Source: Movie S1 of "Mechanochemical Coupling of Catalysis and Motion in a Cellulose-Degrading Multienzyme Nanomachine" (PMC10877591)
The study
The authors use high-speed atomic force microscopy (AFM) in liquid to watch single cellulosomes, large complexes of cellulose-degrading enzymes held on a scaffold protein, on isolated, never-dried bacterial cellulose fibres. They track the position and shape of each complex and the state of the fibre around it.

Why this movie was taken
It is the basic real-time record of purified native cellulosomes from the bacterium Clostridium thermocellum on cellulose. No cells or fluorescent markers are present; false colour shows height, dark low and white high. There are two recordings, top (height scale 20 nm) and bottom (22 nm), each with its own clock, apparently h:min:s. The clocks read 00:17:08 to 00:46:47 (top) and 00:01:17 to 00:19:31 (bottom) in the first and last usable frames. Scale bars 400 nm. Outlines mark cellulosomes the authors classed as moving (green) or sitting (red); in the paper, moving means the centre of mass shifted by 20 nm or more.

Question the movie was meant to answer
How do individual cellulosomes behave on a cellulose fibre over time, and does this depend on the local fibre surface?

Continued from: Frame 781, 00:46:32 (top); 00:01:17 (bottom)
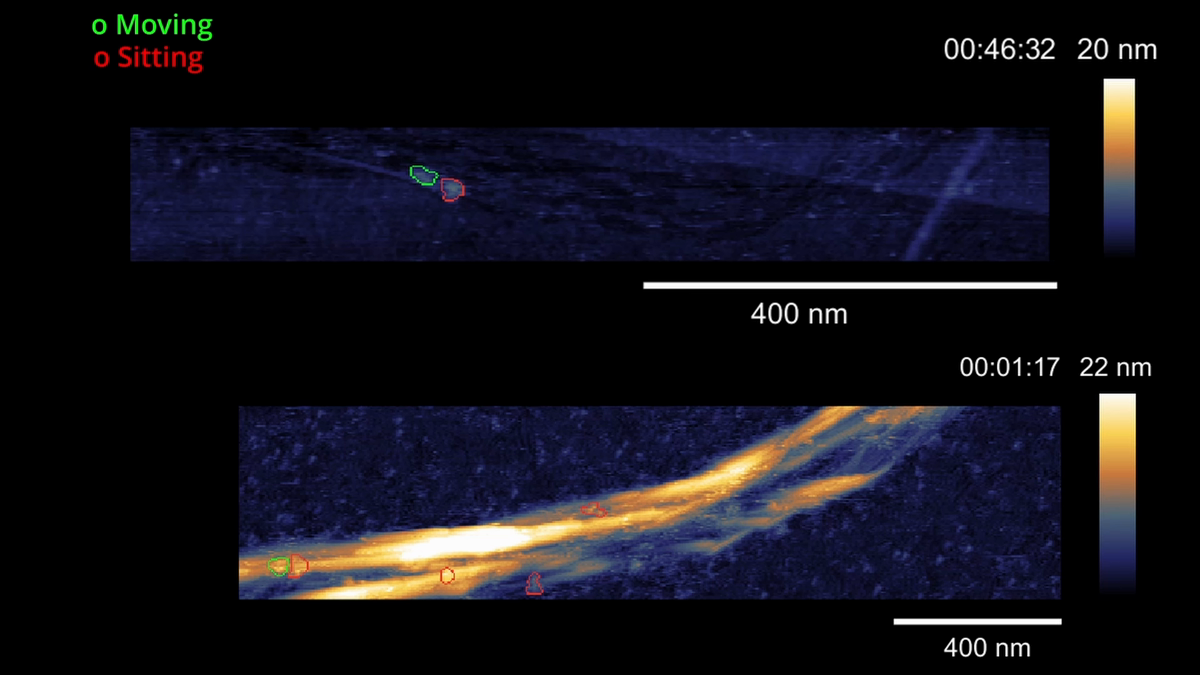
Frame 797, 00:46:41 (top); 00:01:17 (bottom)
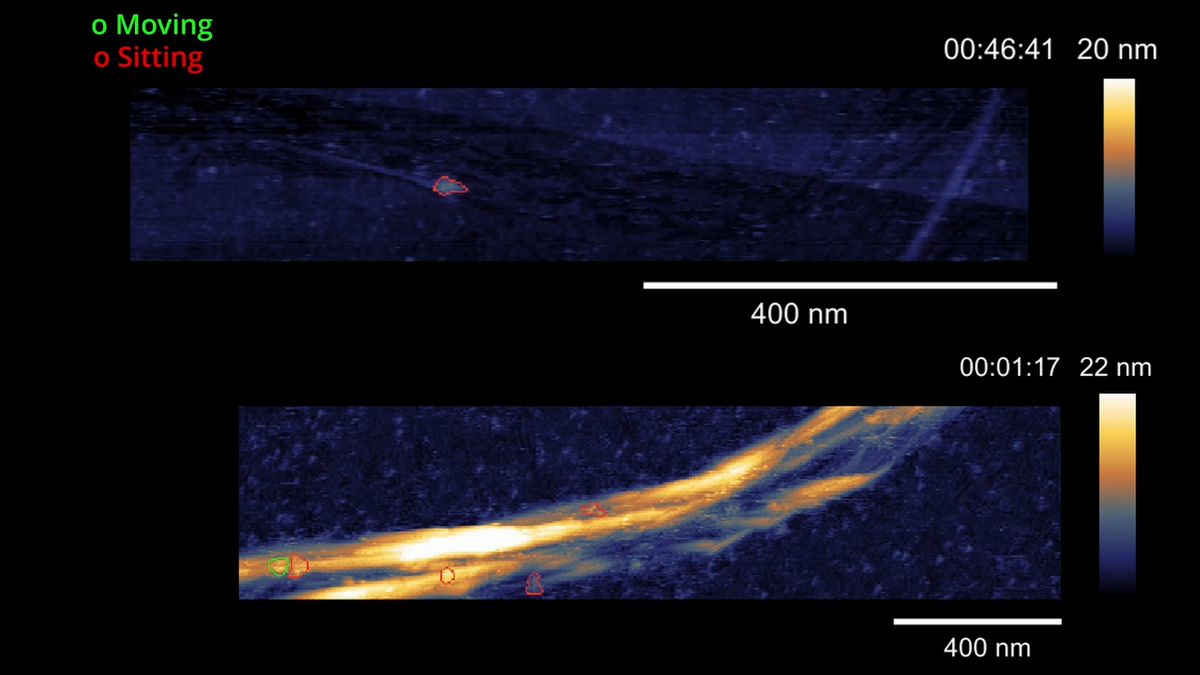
The moving cellulosome has left the remnant strand within 9 s, most likely by detaching, while its sitting neighbour still holds the strand's end. The survivor's centre shifts only a few nanometres, but its outline goes from compact, about 23 nm across, to roughly 33 nm long and narrower, with a tapered lobe pointing away from the strand. Flexible linkers in the scaffoldin probably let some enzymes swing out while CBM3a or other enzymes keep their grip. It gains no obvious footprint or height, so merger with the missing complex is less likely, though a compact merger or tip removal cannot be excluded.

The strand appears continuous through the vacated site up to the remaining complex. The 30 nm inward trip therefore did not consume the whole strand end, which weakens cutting as its explanation; loss of a few surface chains would probably be too small to resolve here.

The lower recording is still paused.

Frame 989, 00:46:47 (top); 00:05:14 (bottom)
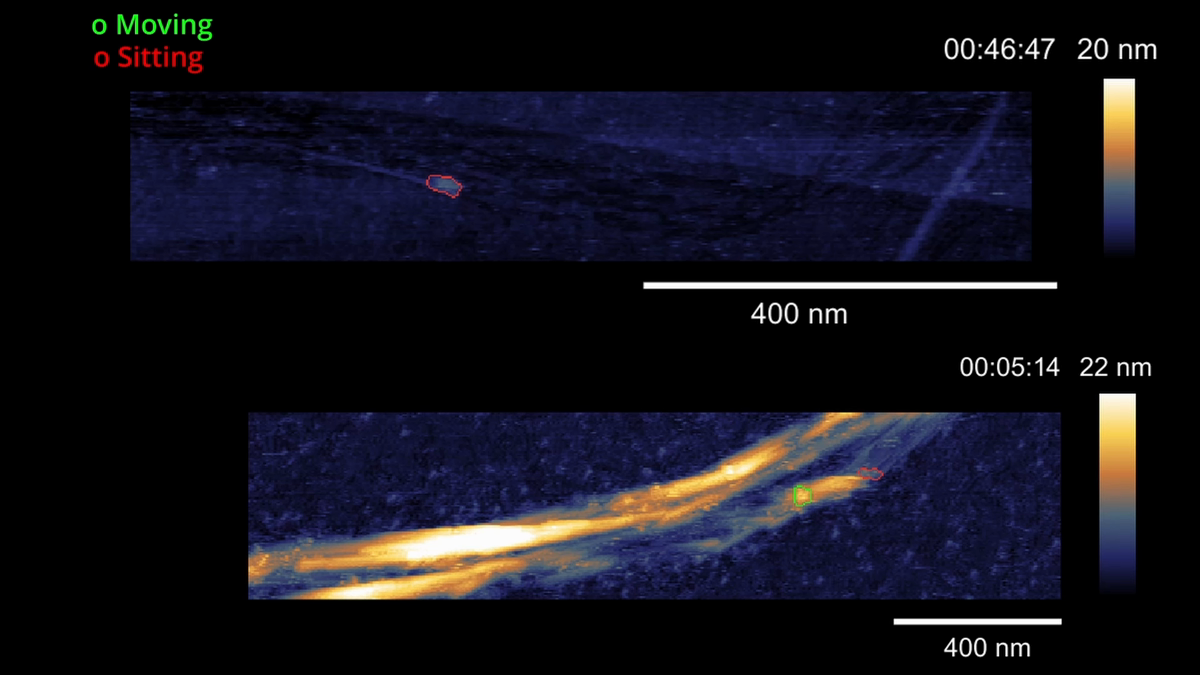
Cellulosomes on the thick lower fibre bind, reshape and shift with almost no loss of cellulose in four minutes, now that this recording has resumed. Most of them only sit, and turnover is fast: six or seven are outlined per scan around 01:31–01:38, fewer afterwards, and many sites empty or fill within one or two scans. A few last: one sitting complex on the outer main bundle keeps its place from 01:31 to at least 03:15, longer than most. Long occupancy without visible loss suggests anchoring, probably through CBM3a, that is often unproductive at this scale.

The clearest moving case lies where the tall side bundle drops to looser strands. A complex is outlined there as sitting from 02:54 to 04:04. It, or a successor, stays almost in place from 04:25 to 04:39, then creeps roughly 25–30 nm toward the bundle's outer tip by 05:14. Processive cutting, diffusive re-gripping or tip pushing could all give this slow advance. At the tip, a sitting complex goes from branched at 04:53 to flat and elongated with little net shift, probably by exchanging enzyme contacts.

Both occupy sites where the bundle ends or steps down, which may expose chain ends. The bundle's thickness would hide surface-chain loss.

On the upper remnant, the sitting complex withdraws its tapered lobe by 46:47, so that reach was reversible; this recording then pauses.

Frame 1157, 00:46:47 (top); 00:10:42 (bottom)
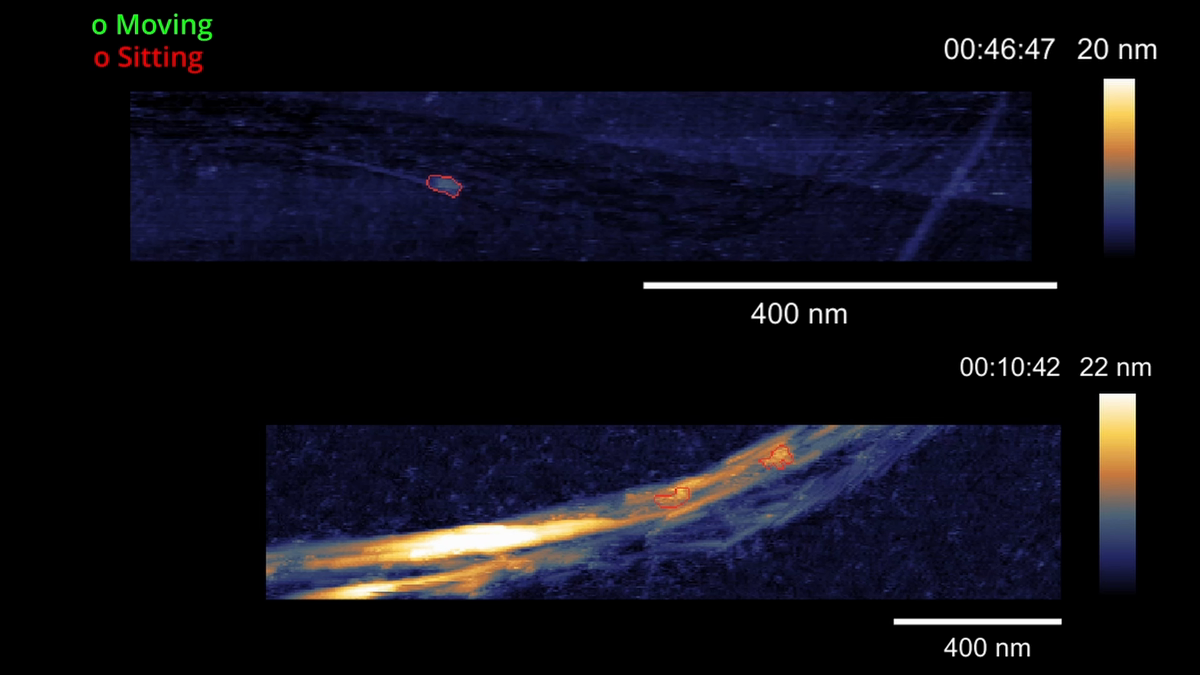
Cellulosomes on the lower fibre now advance and the cellulose beneath is visibly lost. The moving complex at the step of the tall side bundle grows taller and broader by 05:21, perhaps by gaining a partner or lifting a loose strand. It shifts about 25 nm toward the bundle's tip by 05:35 and, if still the same assembly, some 80 nm more by 06:17. That averages about 2 nm per second, a plausible processive rate, and part of the bundle's inner end drops behind it. Re-gripping or tip pushing remains possible. By 06:17 it has reached the tip, where the sitting complex outlined until 05:49 is no longer seen separately, so the two may have met.

At 06:24 its outline covers most of the remaining tall segment, roughly 110 nm, so it probably includes cellulose or several complexes. By 07:13, within 49 s, segment and assembly are both gone, leaving thin strands about half as tall. So abrupt a loss fits release of a cut or loosened fragment better than chain-by-chain digestion, though the step itself was not shown.

Elsewhere a sitting complex holds the end of the low side strand from 07:13 to 08:43 with no clear gap forming under it. The outer main bundle falls from about 16 to 12.5 nm by 10:42, when two complexes are outlined there as sitting. The thick core persists, perhaps because enzymes reach only its surface. The upper recording is paused.

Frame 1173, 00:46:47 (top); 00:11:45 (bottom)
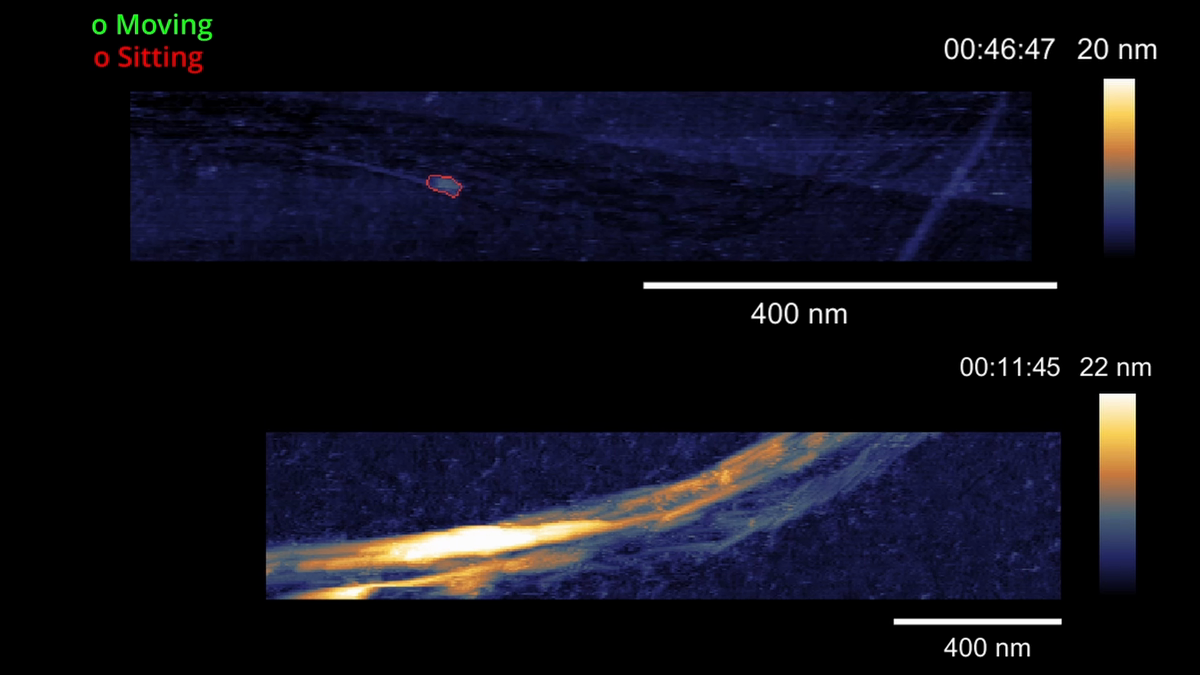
Cellulosomes on the lower fibre now turn over quickly, with one visiting the cellulose for well under a minute. This sitting complex, absent at 11:03, appears by 11:17 where a low side strand tapers off beside the main bundle. It is a compact, tall body about 40 nm across, which hardly shifts by 11:24 and is gone by 11:38. It probably arrived from solution and detached without getting a lasting grip, although the tip could have removed it. The strand shows no clear new loss, so "sitting" here need not mean long or productive binding.

On the outer main bundle, the raised spot at the inner sitting site is lower by 11:03, and the one at the outer site by 11:17. Another spot stands out between them by 11:38. This could be a relocated or newly bound complex, but it is unoutlined and could equally be cellulose relief.

The thick core stays tall, consistent with slow attack from its surface. The upper recording remains paused.

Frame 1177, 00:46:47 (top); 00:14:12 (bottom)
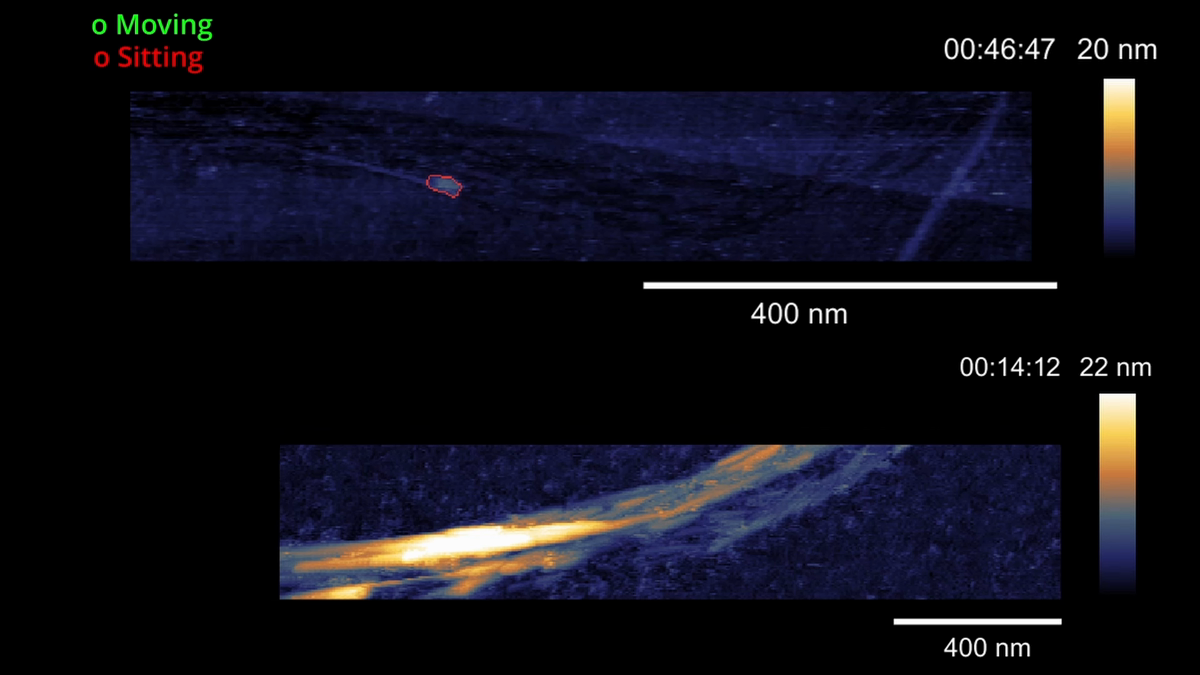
The lower fibre loses cellulose from its thin and loosely bundled parts over these 2.5 min, while its thick core barely changes. On the low side strand, the fine tail, roughly 150 nm long, has faded to a trace, leaving a more abrupt end. The outer main bundle is also lower, with fewer raised strands along its middle. Near the core, the tall piece of the side bundle is now separated from its neighbour by a much lower stretch.

Endoglucanase cuts followed by exoglucanase stripping probably explain this pattern: thin strands have few microfibrils to lose, whereas the core shields its interior. The tip could also have swept away loosened strands, and the intermediate steps are not shown.

The raised spot seen on the outer bundle at 11:38 is gone, which favours a transient complex over lasting relief, though local digestion could also have removed it. No cellulosome is outlined on this fibre now, so the losses cannot be assigned to individual complexes. The upper recording remains paused.

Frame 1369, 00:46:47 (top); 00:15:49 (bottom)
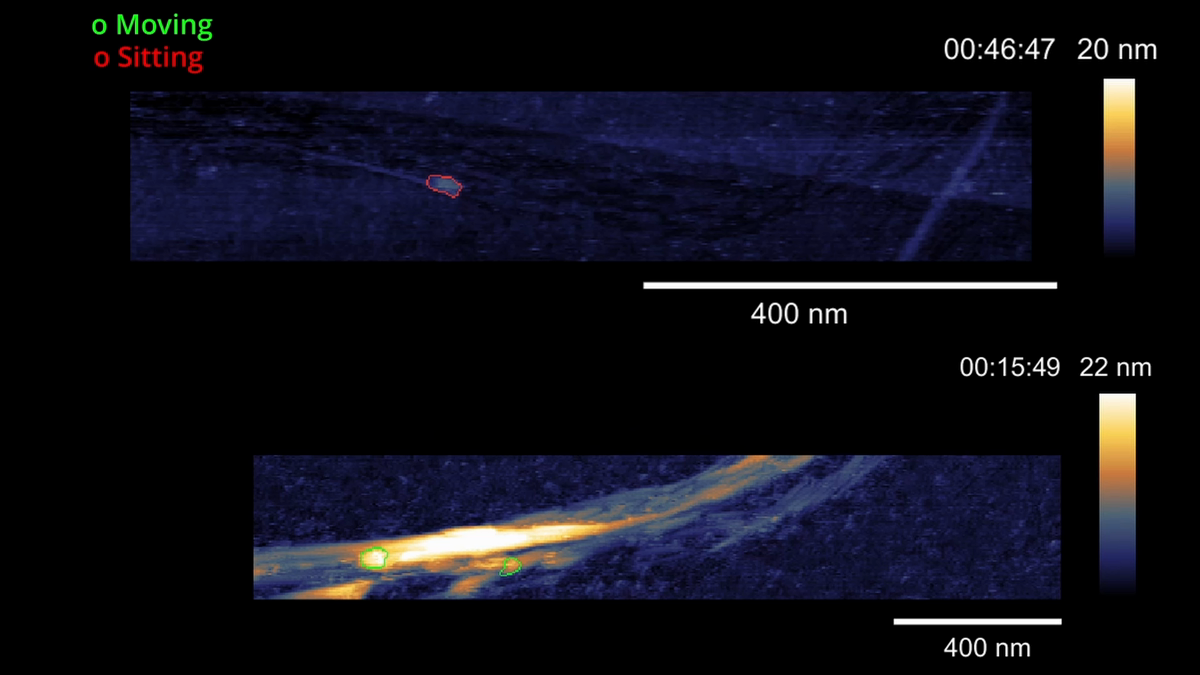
A cellulosome now travels inward with the end of a tall strand on the lower fibre, and that strand disappears behind it. The complex is first outlined at the strand's end at 14:53 and ends about 180 nm closer to the thick core by 15:49, with only lower cellulose in its wake. Its progress is uneven. It covers some 90 nm by 15:14 at about 4 nm per second, then nearly stops until 15:35, when a sitting complex is outlined directly ahead of it. By 15:49 only one body is seen, almost 90 nm further on.

That body is about 65 nm across, against 45 nm before, and much taller, so the two have probably met, or the traveller has gathered loosened cellulose. Receding of the strand end with the complex makes cutting from exposed ends plausible. But removing a whole multi-chain strand this fast is probably beyond one complex; peeling of a loosened strand by the assembly or the tip could explain it as well.

On the side bundle, a moving complex shifts about 55 nm from 14:19 to 14:33 and lies in contact with a sitting one at 14:40; one elongated outline covers their site by 14:47. They may have merged or been tracked together. That assembly then stays nearly in place and becomes lower and smaller, perhaps losing a member.

The upper recording remains paused.

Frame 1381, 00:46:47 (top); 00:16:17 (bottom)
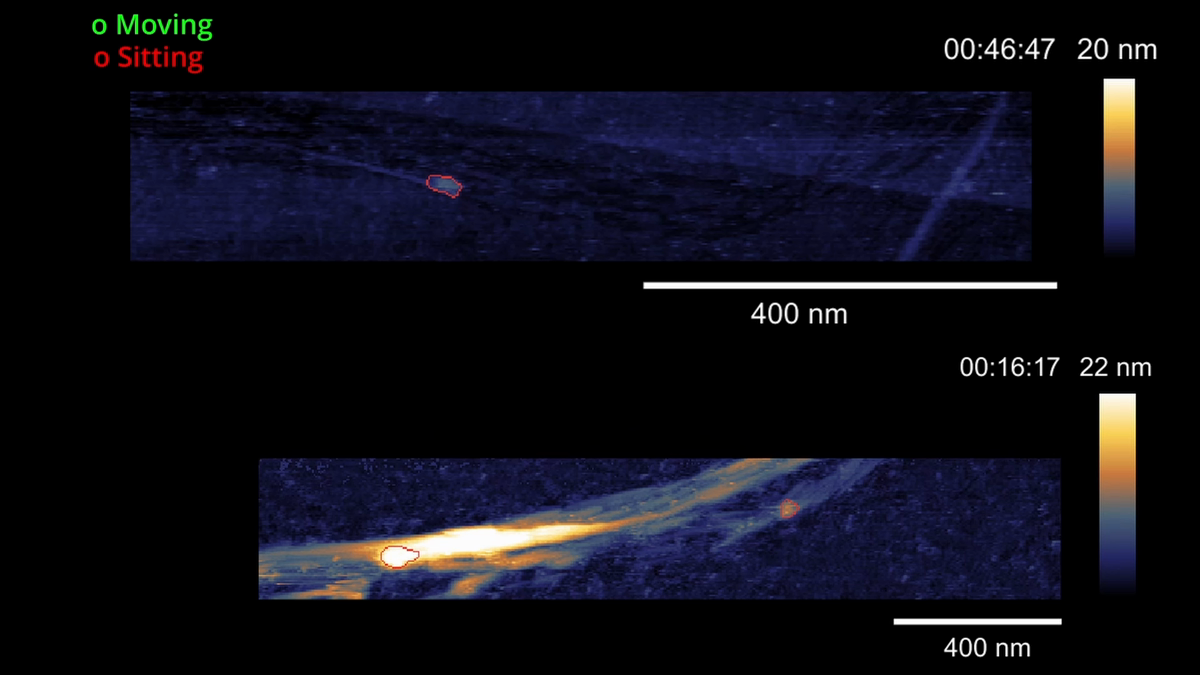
The travelling cellulosome on the lower fibre now stalls where the thick core begins. A body that is probably the same assembly lies 40–45 nm further on at 15:56, about 6 nm per second, similar to its last stretch, and from then on it is classed as sitting. It extends a narrow nose toward the core by 16:10 and has drawn back slightly by 16:17, while its body reaches the 22 nm ceiling. Dense core cellulose probably offers few accessible chain ends, leaving the complex anchored and possibly jammed by cellulose or partners it gathered. The speed of this last step is at the upper end for processive cutting, so slipping, re-gripping or tip pushing fits at least as well. Behind it, the lower strand loses height between 15:56 and 16:10, with streaky scan lines suggesting loosened cellulose moving under the tip.

Elsewhere, a sitting complex appears on the loose outer strand by 15:56 and becomes more compact and taller by 16:17, its centre shifting by about 20 nm at most, perhaps by drawing its enzymes together. On the side bundle, briefly outlined complexes are no longer tracked by 16:17, again suggesting fast turnover. The upper recording remains paused.

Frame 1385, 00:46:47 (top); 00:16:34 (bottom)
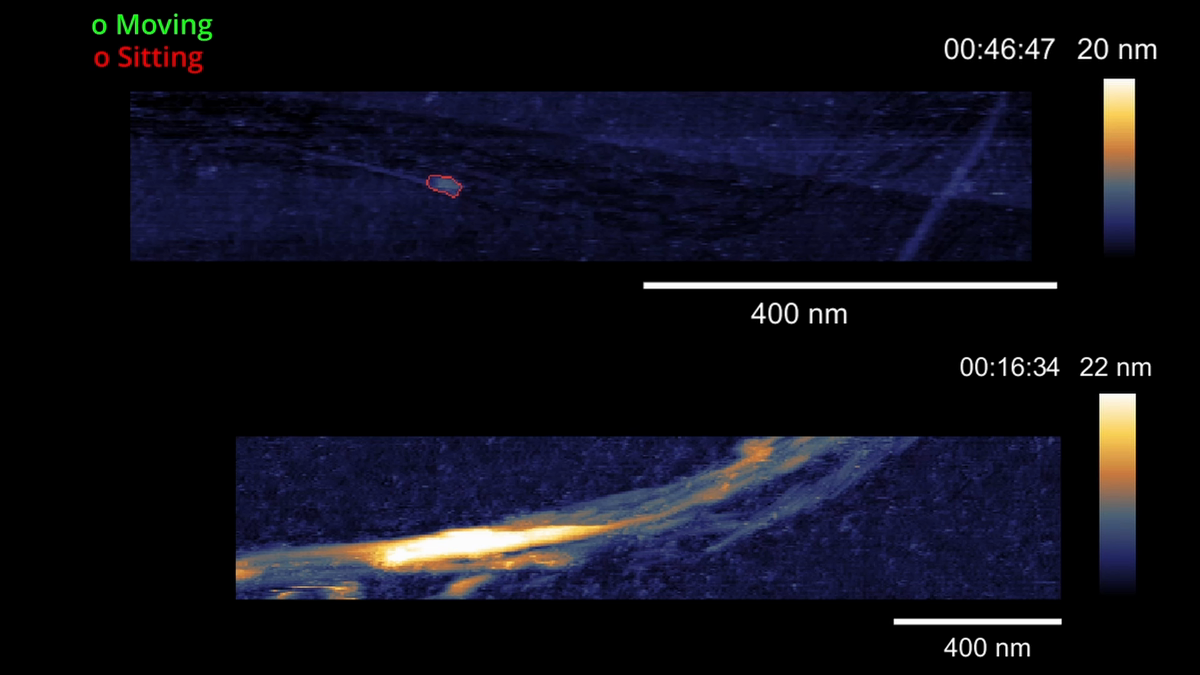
The sitting cellulosome on the loose outer strand has let go within 17 s, so its whole visit lasted less than about 45 s. The strand now runs through the vacated site without a gap or notch and still tapers to its end. Drawing into a compact, taller form beforehand may have left it fewer enzyme contacts, making release easier, but tip removal is possible. Any cutting was too slight to resolve here.

The large complex that stalled at the core is no longer outlined or distinct. Tall material still fills the core's end, so the complex may have settled against the core, or left while cellulose it gathered remained. The core itself shows no clear loss. The lower strand nearby now appears as broken, streaky lines, consistent with loosened cellulose shifting under the tip.

A raised knob on the outer main bundle lies at the edge of the earlier view, so it need not be a new arrival. The upper recording remains paused.

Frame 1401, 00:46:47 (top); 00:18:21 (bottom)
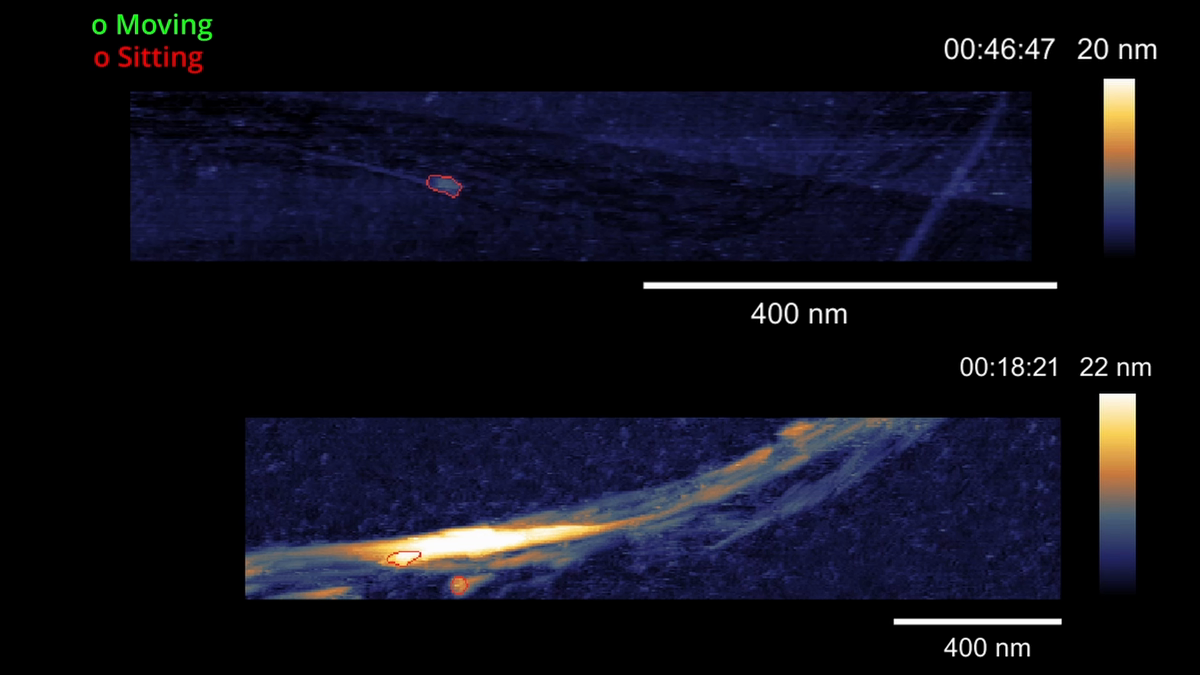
A cellulosome on the side bundle advances and then stalls, while another settles at the end of the thick core. The moving complex, first outlined at 17:30, shifts about 50 nm along the low side bundle by 17:51 and then barely moves. It averages 2–3 nm per second, which fits processive cutting, though re-gripping or tip pushing would also fit. It also broadens, perhaps by gathering cellulose or a partner. By 18:21 a smaller, compact sitting complex occupies nearly the same site; it could be the same assembly after losing material. The tall side-bundle piece around it is now largely reduced to low strands, consistent with local digestion, although tip removal remains possible.

The complex at the core's end goes from rounded at 17:58 to elongated along the fibre by 18:21, almost in place, probably by spreading its enzyme contacts. It lies near where the travelling complex stalled, so it may be that assembly, but a new arrival is equally possible. The core shows no clear loss. The upper recording remains paused.

